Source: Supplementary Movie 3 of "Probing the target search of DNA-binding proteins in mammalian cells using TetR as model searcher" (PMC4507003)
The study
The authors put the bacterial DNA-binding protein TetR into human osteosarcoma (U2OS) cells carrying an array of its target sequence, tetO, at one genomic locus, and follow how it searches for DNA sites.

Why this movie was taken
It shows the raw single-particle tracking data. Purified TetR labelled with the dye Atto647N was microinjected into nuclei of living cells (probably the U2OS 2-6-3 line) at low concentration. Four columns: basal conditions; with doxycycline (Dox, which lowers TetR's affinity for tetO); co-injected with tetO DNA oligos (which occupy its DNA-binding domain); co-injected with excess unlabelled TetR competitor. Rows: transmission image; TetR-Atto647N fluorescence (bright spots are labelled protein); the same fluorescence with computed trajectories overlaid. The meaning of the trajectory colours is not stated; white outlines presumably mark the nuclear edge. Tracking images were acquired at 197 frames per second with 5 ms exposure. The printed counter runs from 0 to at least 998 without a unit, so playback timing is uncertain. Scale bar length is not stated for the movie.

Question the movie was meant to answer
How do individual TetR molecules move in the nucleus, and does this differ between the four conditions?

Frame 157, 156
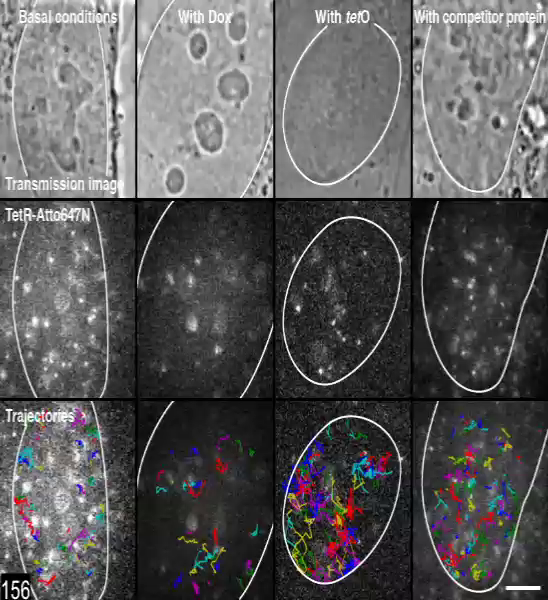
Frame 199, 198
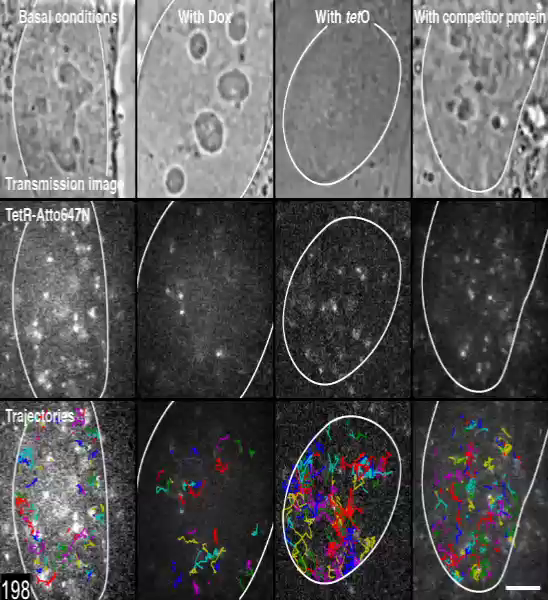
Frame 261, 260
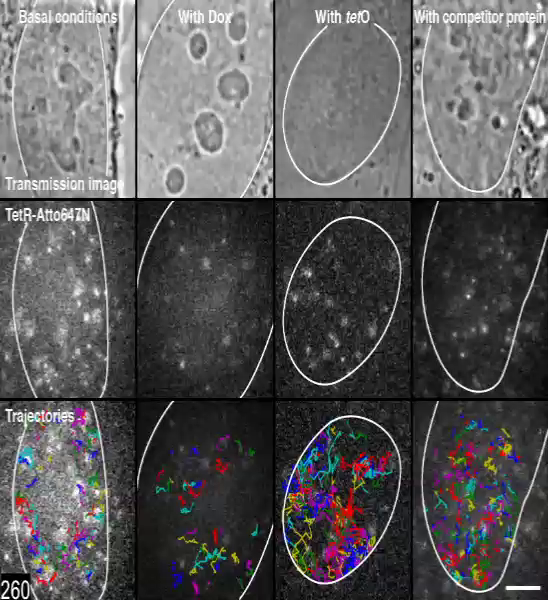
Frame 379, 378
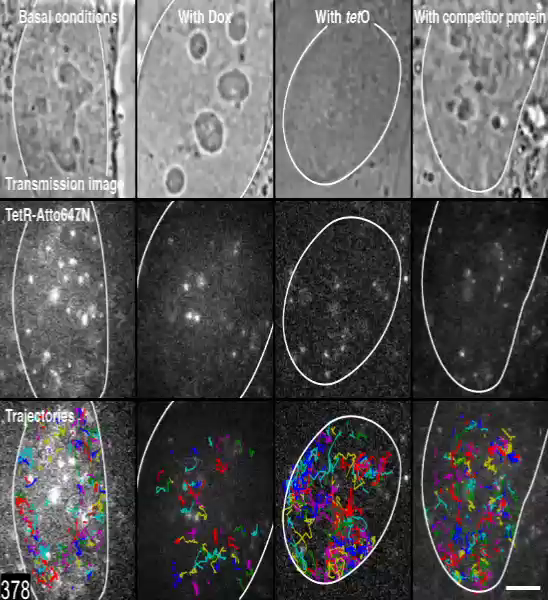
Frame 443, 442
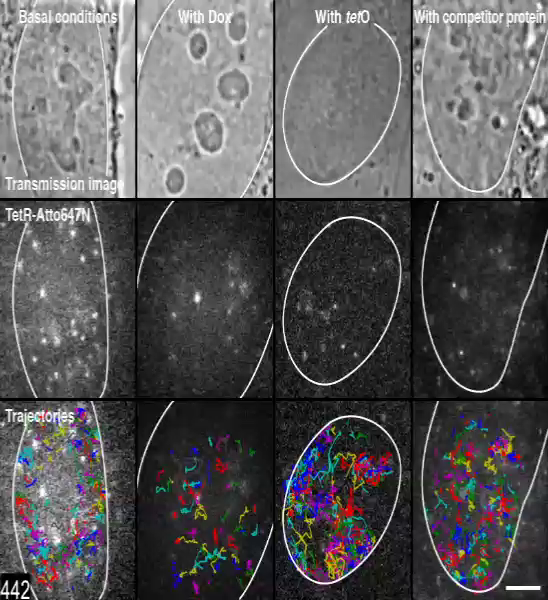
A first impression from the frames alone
Slow TetR signals and a track tangle lie at or over presumed nucleoli despite Dox. In the frames, the long-fixed ring-like patch, the low spot held from about 136 to 236, and the tangle of paths that thickens low in the nucleus by about frame 261 all fall at the edge of, or over, two dense bodies. If the panels are registered, TetR with weakened tetO binding still slows at or explores these bodies. Guesses: weak contacts with perinucleolar chromatin, rDNA or charged nucleolar material, independent of specific DNA binding. Alternatives: chance overlap in projection, or stuck protein out of focus.

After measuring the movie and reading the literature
Two TetR molecules paused at nucleolus-like edges
In one doxycycline-treated nucleus two of 54 tracked TetR spots drifted to the edge of a nucleolus-like body and lingered there for a fraction of a second, but slowing at such edges was not shown to exceed chance, and two other movies show TetR mildly depleted from nucleoli with no bright rim.

The test this claim most needs came out short. At the edges of the nucleolus-like bodies, tracked TetR moved slightly less than elsewhere, but not significantly so compared with randomly placed bodies (p=0.12). A nucleolar marker, an inert protein and more Dox nuclei, also needed, are not available.

What is seen is narrower than the first reader's account. In one Dox nucleus, 2 of 54 tracked spots slowed at an edge. One approached the lower body from outside, rested at its edge at about frames 143-189, and left. The other stayed outside the upper-right body until about 555, then hugged its edge from about 573 to 701. Neither went deep. At 197 raw frames per second, which is assumed, that is about 0.24 and 0.65 s. The second was as slow 1.4-1.5 µm away from the body, and 15 of 54 tracks slowed somewhere. The low spot was not held from 136 to 236, the rings look like defocused molecules, and the largest track cluster is away from all bodies.

Some measurements go against me. Detections are 1.30 times expected at the rims (p=0.001), and short fragments and slow steps give similar nominal excesses (p=0.01 to 0.05). These tests overlap and are uncorrected; successive detections are not independent; without the two tracks the excess is 1.20 (p=0.06). Long fragments are enriched inside (p=0.019) but not at the rim (p=0.48). Median movement is lowest at the edge, on 13 windows, seven of them from the two tracks' own neighbourhoods. A weak effect is therefore not excluded.

The other movies do not repeat it. With Dox, TetR-GFP is at 0.84-0.90 of nucleoplasm in four large bodies of Movie 2 and 0.79-0.88 in 8 of 8 dark bodies of Movie 6, with no bright rim. Blur could hide a thin shell.

The paper already shows confined motion persisting with Dox, a brief pause in 1 of 4 displayed Dox tracks, and occasional nucleolar exclusion with tetO. It maps no Dox track onto nucleoli in what I read. The nearest other opened paper finds inert GFP slower inside nucleoli.

I favour ordinary residual confined motion in two long tracks that met an edge (about 70%). Real brief retention is about 20%, and a new effect about 12%. That the bodies are nucleoli, that spots are single molecules, and every cause are inferred or untested.

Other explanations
(1) Genuine brief retention at the edge (perinucleolar chromatin or crowded interface), about 20%. For: two pauses, little deep entry, nominal rim excesses, one window at 0.002 µm²/s. Against: slowing not significant (p=0.12; p=0.15-0.22); rim excess p=0.06 without the two tracks; no bright TetR-GFP rim.
(2) Binding inside nucleolar material, about 4%. For: long fragments are enriched inside (2.11, p=0.019). Against: inside detections 0.98; TetR-GFP depleted; inside windows have the largest median Rg, 0.313 µm. Bodies disagree: D inside is sparse (0.25 against 0.43 spots/px), A and C are denser.
(3) Stuck protein or defocus, about 4%. The rings look defocused, but the key spots are compact and mobile. A fixed spot near (129,119), 143 detections over frames 39-917, shows what immobile looks like.
(4) Camera misregistration, about 2%. Outlines match at zero shift; not a camera test.

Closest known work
Nearest opened: PMC6053083 (opened, passages): inert GFP diffuses more slowly and heterogeneously inside HeLa nucleoli, with a concentration step at the interface. Same: nucleoli alter diffusion without specific binding. Differs: ensemble correlation, inside the nucleolus, no edge pauses.
PMC4507003 (opened, source): persistent confined motion with Dox, one short Dox pause in Supplementary Fig. 3, occasional nucleolar exclusion; no mapping of Dox tracks to nucleoli.
PMC4095940 (opened, word search for nucleoli, no match): global and local explorers; nothing nucleolar found.
PMC6679011 and PMC2660426 (search openings only, not opened): probes mobile in dense nucleoli; inert eGFP oligomers in chromatin.
Left as new: only two edge pauses in one Dox nucleus, not shown to exceed chance. Search covered openly licensed titles and abstracts.

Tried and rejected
Needed but impossible here: a nucleolar marker, an inert labelled protein, many Dox nuclei, axial position. Competitor column, two bodies: inside 0.69 (p=0.67), rim 1.34 (p=0.19), very wide nulls, uninformative. Basal column not tested (irregular bodies), tetO column shows none. Median step shows no clear local slowing: 2.39 px inside, 2.31 rim, 2.51-2.58 outside, 1.93 far away, the last probably lowered by the fixed edge spot. Skating along the surface: tangential and radial displacement gave no consistent pattern, and arc values jump at a contour defect on C. In Movie 2 small segmented objects, mostly at the nuclear margin, were 0.96-1.11 of surroundings inside and 0.96-1.10 at the rim; I did not count them as nucleoli. Short-window diffusion values are noisy (one negative).

